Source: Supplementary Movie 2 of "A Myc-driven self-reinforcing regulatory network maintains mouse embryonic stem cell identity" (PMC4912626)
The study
The authors grow mouse embryonic stem cells either with the growth factor LIF or without LIF but with an exogenous Myc fusion protein (MycER) that is switched on by 4-hydroxytamoxifen (OHT). They compare self-renewal, cell cycle, gene expression and chromatin between conditions.

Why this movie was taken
It is part of the basic description of growth by single-cell tracking. It shows ES-MycER cells at passage 1 without LIF and with OHT; Movie 1 is the passage 1 LIF condition. One greyscale field, no labels. The caption says the cells express H2B-mCherry, a histone fusion that marks chromatin (nuclei and chromosomes); the methods say H2B-eGFP, so the fluorophore is unsure. Methods: 20x objective, 37 °C, 5% CO2, one image every 20 min for 48 h. The file has 124 frames and no printed clock or scale bar, so exact duration and scale are unsure.

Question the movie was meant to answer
In this condition, how do individual cells and their descendants behave over time, including timing and pattern of divisions, survival and arrangement?

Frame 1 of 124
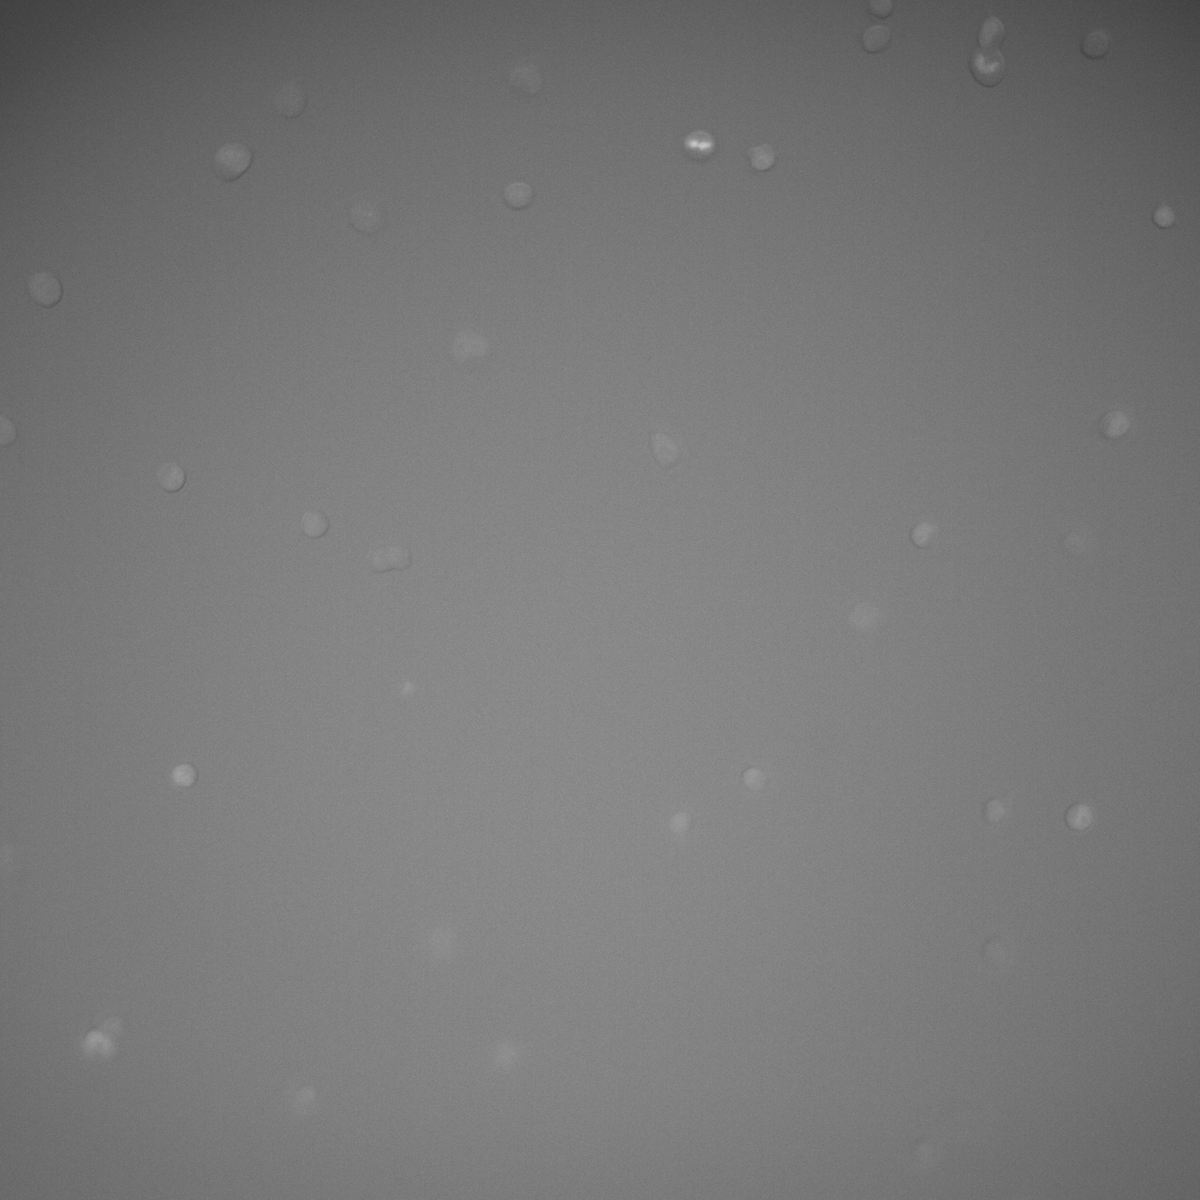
Mouse embryonic stem cells are starting here as a sparse, freshly seeded population of mostly single cells, so descendants can be followed from individual founders. In other work, LIF sustains self-renewal through JAK-STAT3 and helps keep Myc high, while its withdrawal lets Myc fall and cells differentiate. Here LIF is absent and MycER stands in: OHT releases the fusion protein from its chaperone-held inactive state, so it can pair with Max on DNA and drive genes for growth, metabolism and proliferation. The movie probes whether that input alone keeps cells dividing and surviving, and how their progeny are arranged. Mouse ES cells typically cycle in about 10-15 h with a short G1, so two days could span several generations.

The cells are rounded and scattered, with only a few touching pairs, and they have not visibly spread or built colonies; the blurred ones probably lie at other heights, perhaps still settling. Most show weak, diffuse H2B signal, consistent with interphase chromatin. One cell holds a bright, compact, two-lobed bar, probably a metaphase plate or early anaphase, and a cell in a touching pair has a bright curved band that may also be mitotic. Condensed dying chromatin can look similar, so later frames must decide.

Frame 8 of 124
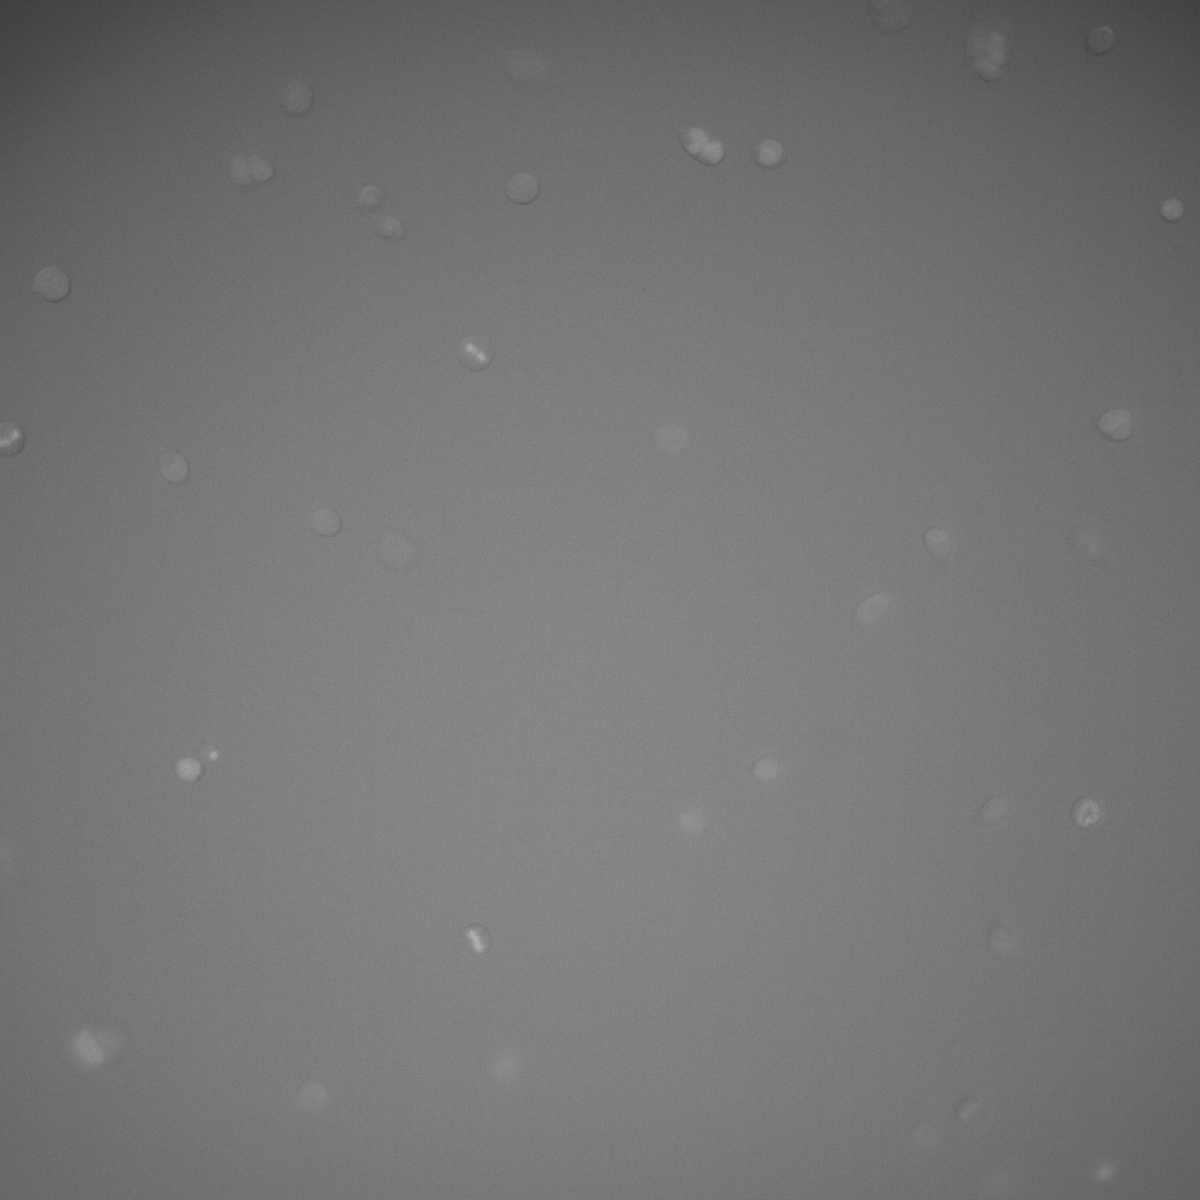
The founders are already cycling, and asynchronously. Over these seven intervals (about 2 h 20 min if the 20 min spacing holds), at least three single cells complete mitosis. The bright bar seen at the start was a metaphase plate: its chromatin separates into two daughters by the third frame, and their nuclei are now broader and more diffuse, as expected on return to interphase. Two other cells align a plate and then divide within one or two frames, roughly 20-40 min. The curved band in the touching pair was probably mitotic too, since that group now holds more nuclei.

Four more cells now hold plates, one of them faint and near the bottom edge, and another has a ring of chromatin, probably prometaphase or a plate seen end-on. Most sisters stay touching or close, perhaps through E-cadherin, the likely start of clonal colonies.

A small, dense body drifting past is probably a dead-cell fragment, but no tracked founder visibly dies. These early divisions were probably committed before filming, so they cannot yet show that MycER sustains cycling.

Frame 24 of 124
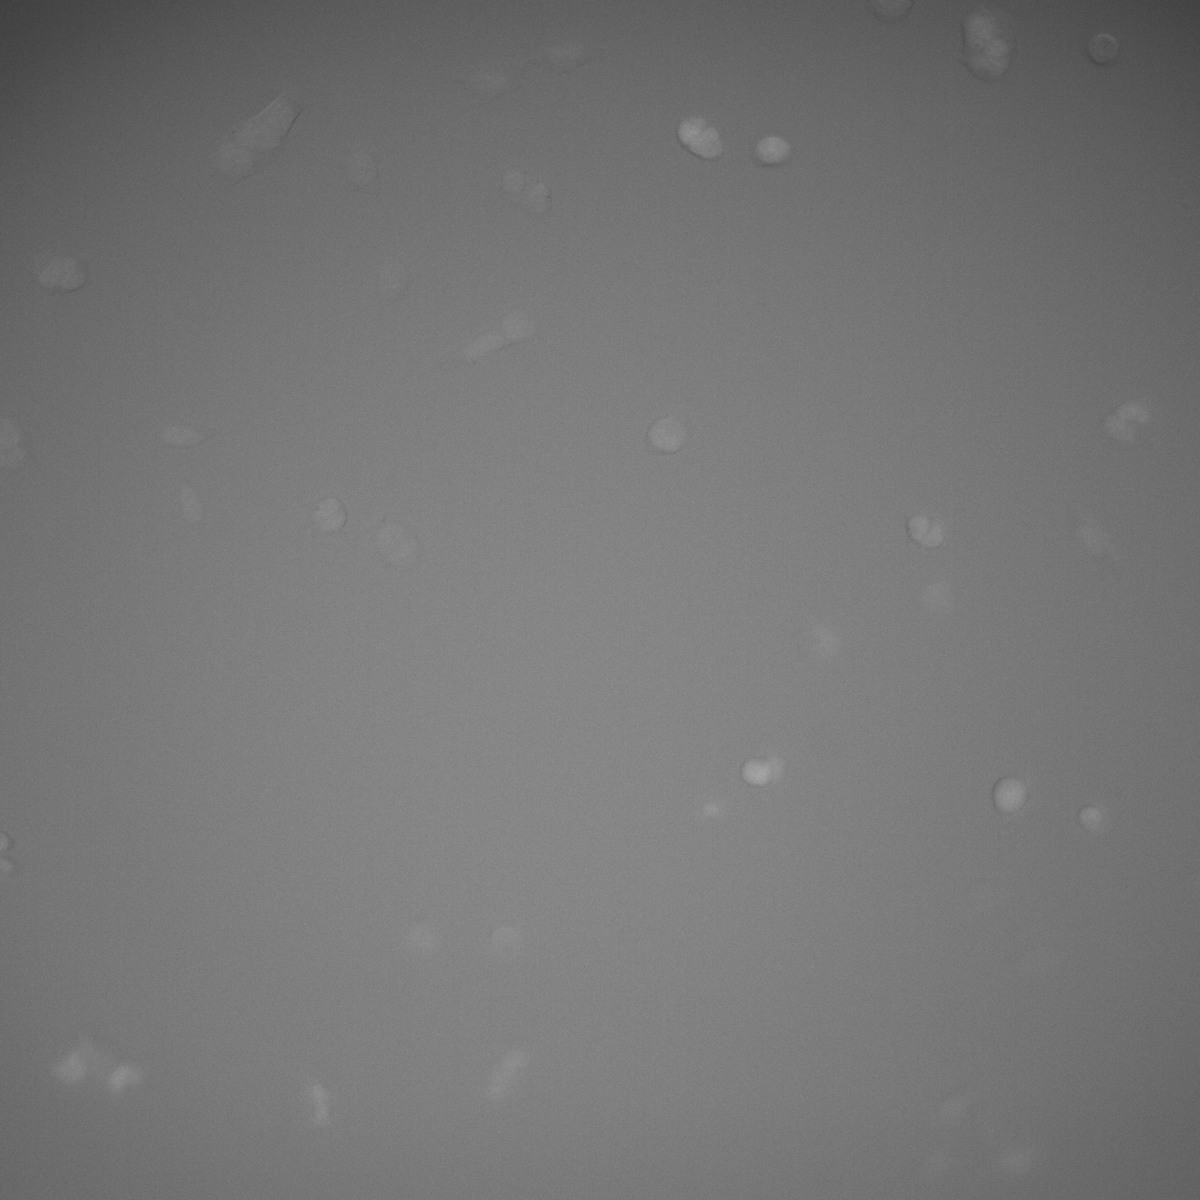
Most founders that were still in interphase are now going through their first filmed division, so growth has spread well beyond cells already in mitosis at the start. Over about 5 h 20 min, the plates seen earlier split, the chromatin ring forms a plate and resolves into two daughters, and about fifteen more cells divide. Individual mitoses finish within a few frames, while their onsets are spread over hours. Two members of one cluster divide about an hour apart, perhaps sisters still nearly in step. I see no clear second division in a tracked lineage, so cycle length and sustained MycER drive remain untested.

Many daughters also spread, their H2B signal fading as nuclei flatten and decondense. Some pairs stay together, but several separate by a few cell widths, so adhesion between sisters is less uniform than I suggested earlier. Elongation probably reflects attachment and migration; it does not establish differentiation. A few cells remain round and undivided. The dense cell beside the fragment has disappeared, probably by detaching, so its death is unproven.

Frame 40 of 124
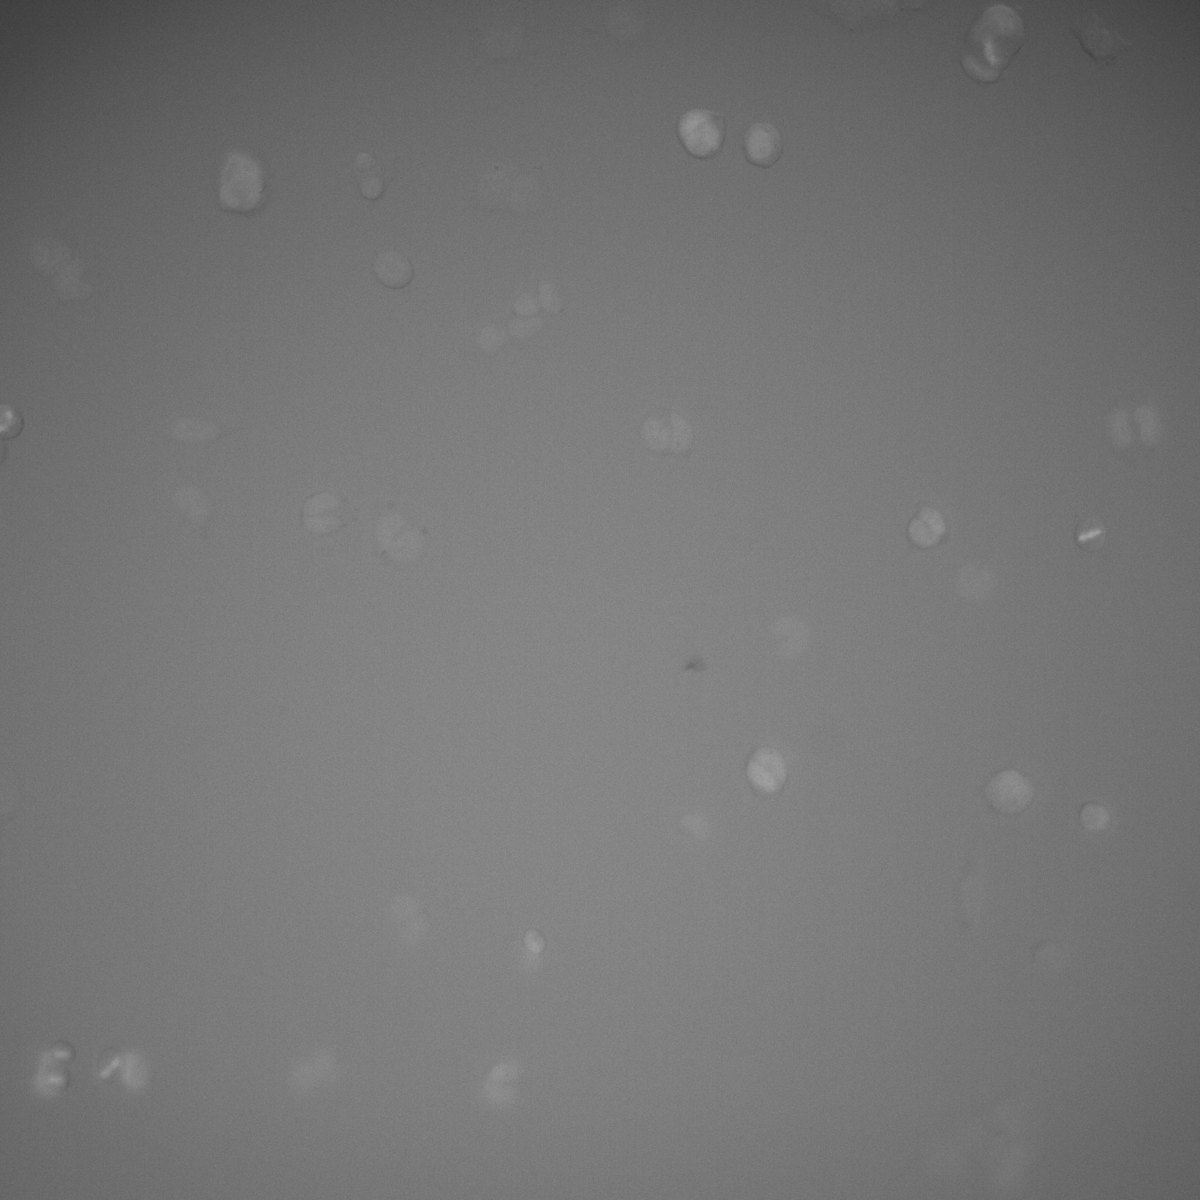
A second round of division is beginning, and related cells enter it nearly together. The elongated pair in the upper half are sisters from a founder that divided at frame 9; both condense and divide together about an hour before this frame, leaving four nuclei after a cycle of about 9.7 h. In the separated lower pair, sisters born at frame 10, one cell divides while the other still holds a plate, and the second follows about 40 min later, giving roughly 9 and 9.7 h. They stay in step without touching, so inherited cell-cycle state is likelier than contact signalling. These cycles are at the fast end for ES cells, which in serum with LIF take about 11-14 h [PMC6541595].

Other lineages are a round behind. Two cells near the top and centre made their first filmed division only about 4 h ago, and a spread cell toward the right edge now rounds up onto its first plate.

Neighbouring lower-left cells hold separating chromatin and a plate, and the top-right cluster a plate. The elongated upper-left group has drawn into a compact mound as its cells divide, probably through cadherin adhesion, so earlier spreading was at least partly reversible. I see no clear death. Continued cycling fits active MycER, but residual LIF effects are not excluded.

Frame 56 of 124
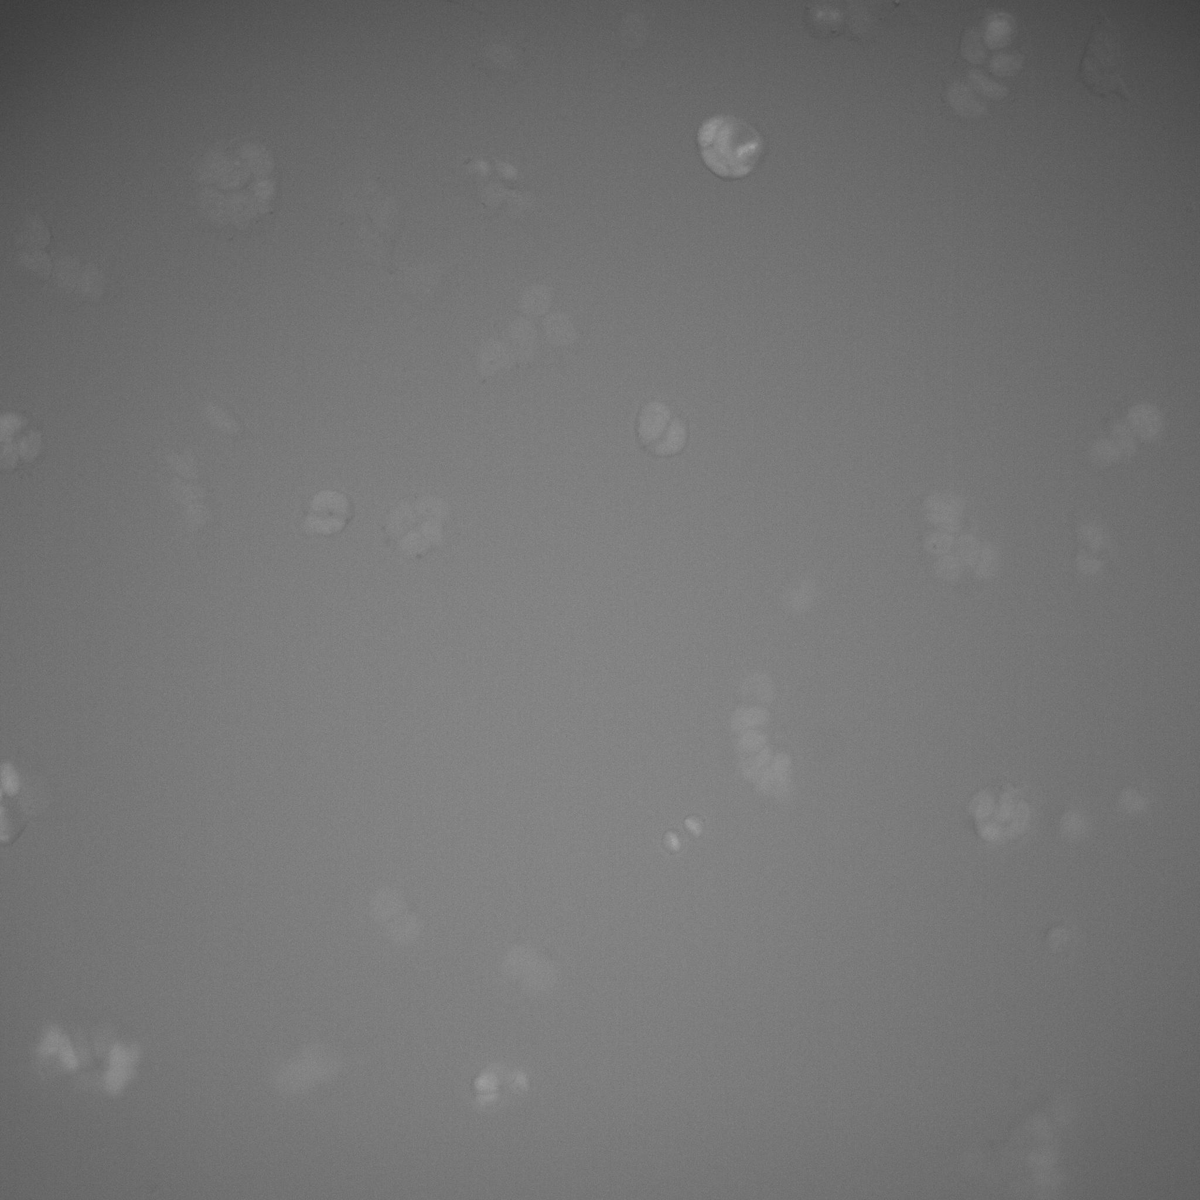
The early-starting lineages are now well into their second round of division, and small colonies are growing by both division and fusion. Related cells often divide close together. Both members of one left-hand doublet divide within about an hour or two, giving four nuclei. Two cells several widths apart beside them, sisters born at frame 14, divide in the same frame about 11.3 h later, supporting inherited timing over contact. Synchrony has limits: in the right-hand pair only one cell divides. Two compact doublets stay undivided, but they were born about 7 h and 9 h into the film, so one is still within a normal cycle and the other only slightly slow; neither need have left the cycle.

The two rounded clusters near the top meet and compact into one smooth colony within about 3-4 h, and it now holds a plate. Cadherin adhesion and surface tension probably drive this, so a colony need not descend from one contiguous clone. Other mounds loosen into rosettes or columns after dividing. I see no clear death, so proliferation outpaces loss, though residual LIF effects remain possible.

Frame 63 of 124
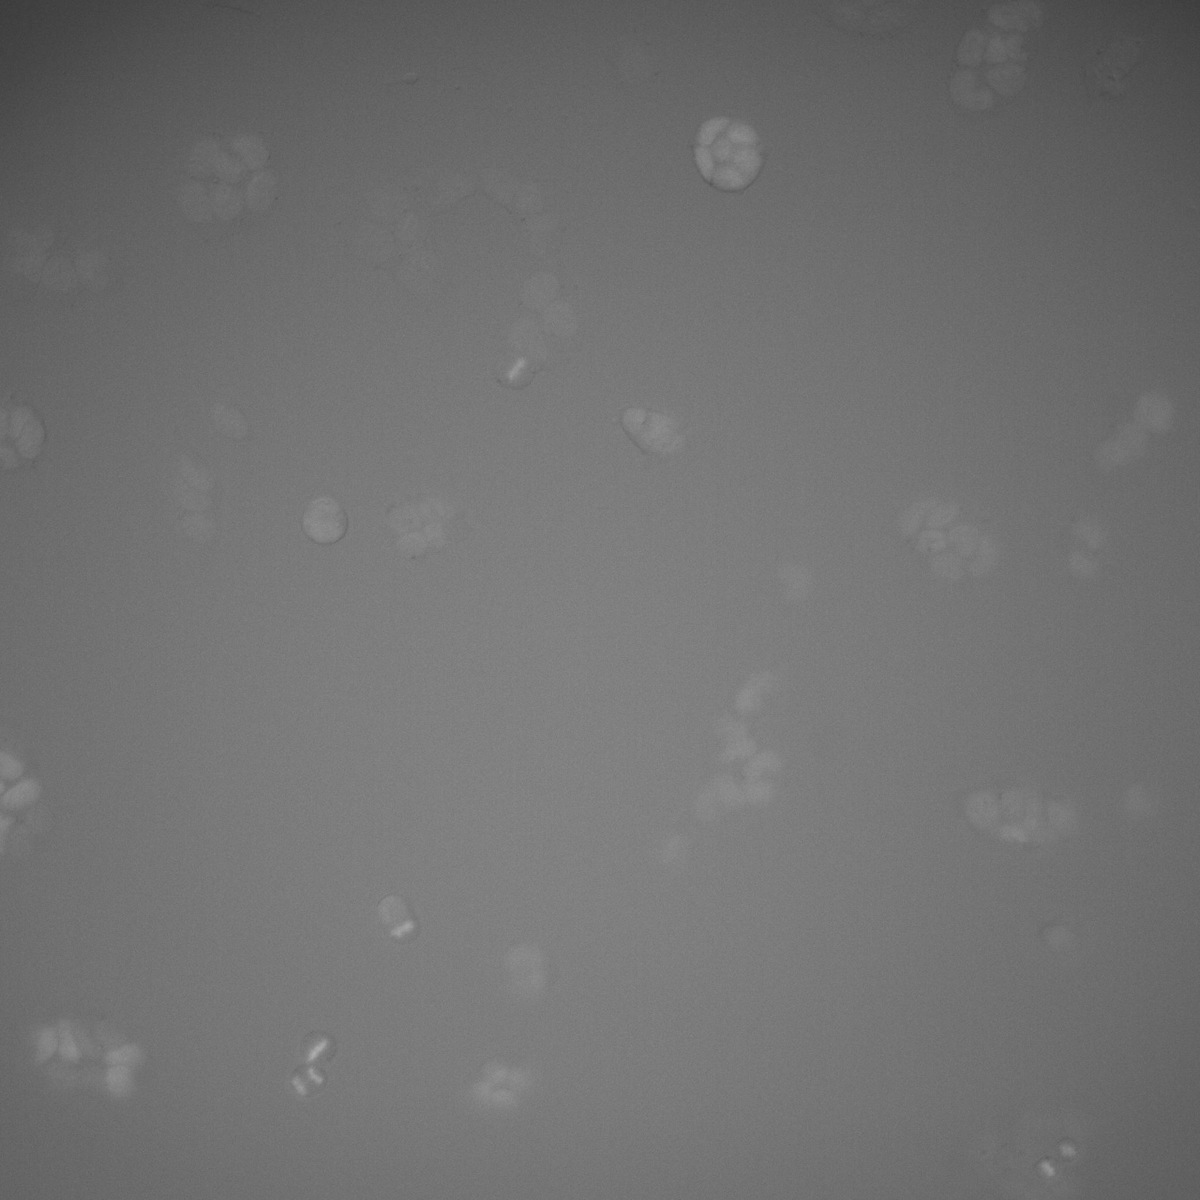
The two compact doublets that had not divided now do so, and they differ in pace. In the central one, born about 9 h into the film, one cell condenses its chromatin and divides, its partner briefly separates, and it follows about 20 min later; both cycles took roughly 10-11 h, so this pair started late but was never slow. The other doublet, born two hours earlier, shows only one division, about 13 h after its birth, and its partner waits still longer. Cycle lengths therefore vary between families and, here, between sisters, probably through growth or G1 length.

The central daughters pull back into a mound within about an hour, so mitotic rounding probably loosens contacts only temporarily before adhesion recovers. A lower doublet is caught with one cell at metaphase and the other in anaphase, still in step about 13 h after birth, whereas a nearby doublet pairs a plate with an interphase nucleus.

The upper colony's plate has resolved, leaving a smooth ring of interphase nuclei, and a lower-right colony joins its single neighbour. Near the top, recently divided cells flatten into a loose arc that bridges neighbouring families. I see no clear death; continued cycling still fits MycER support, without excluding residual LIF effects.

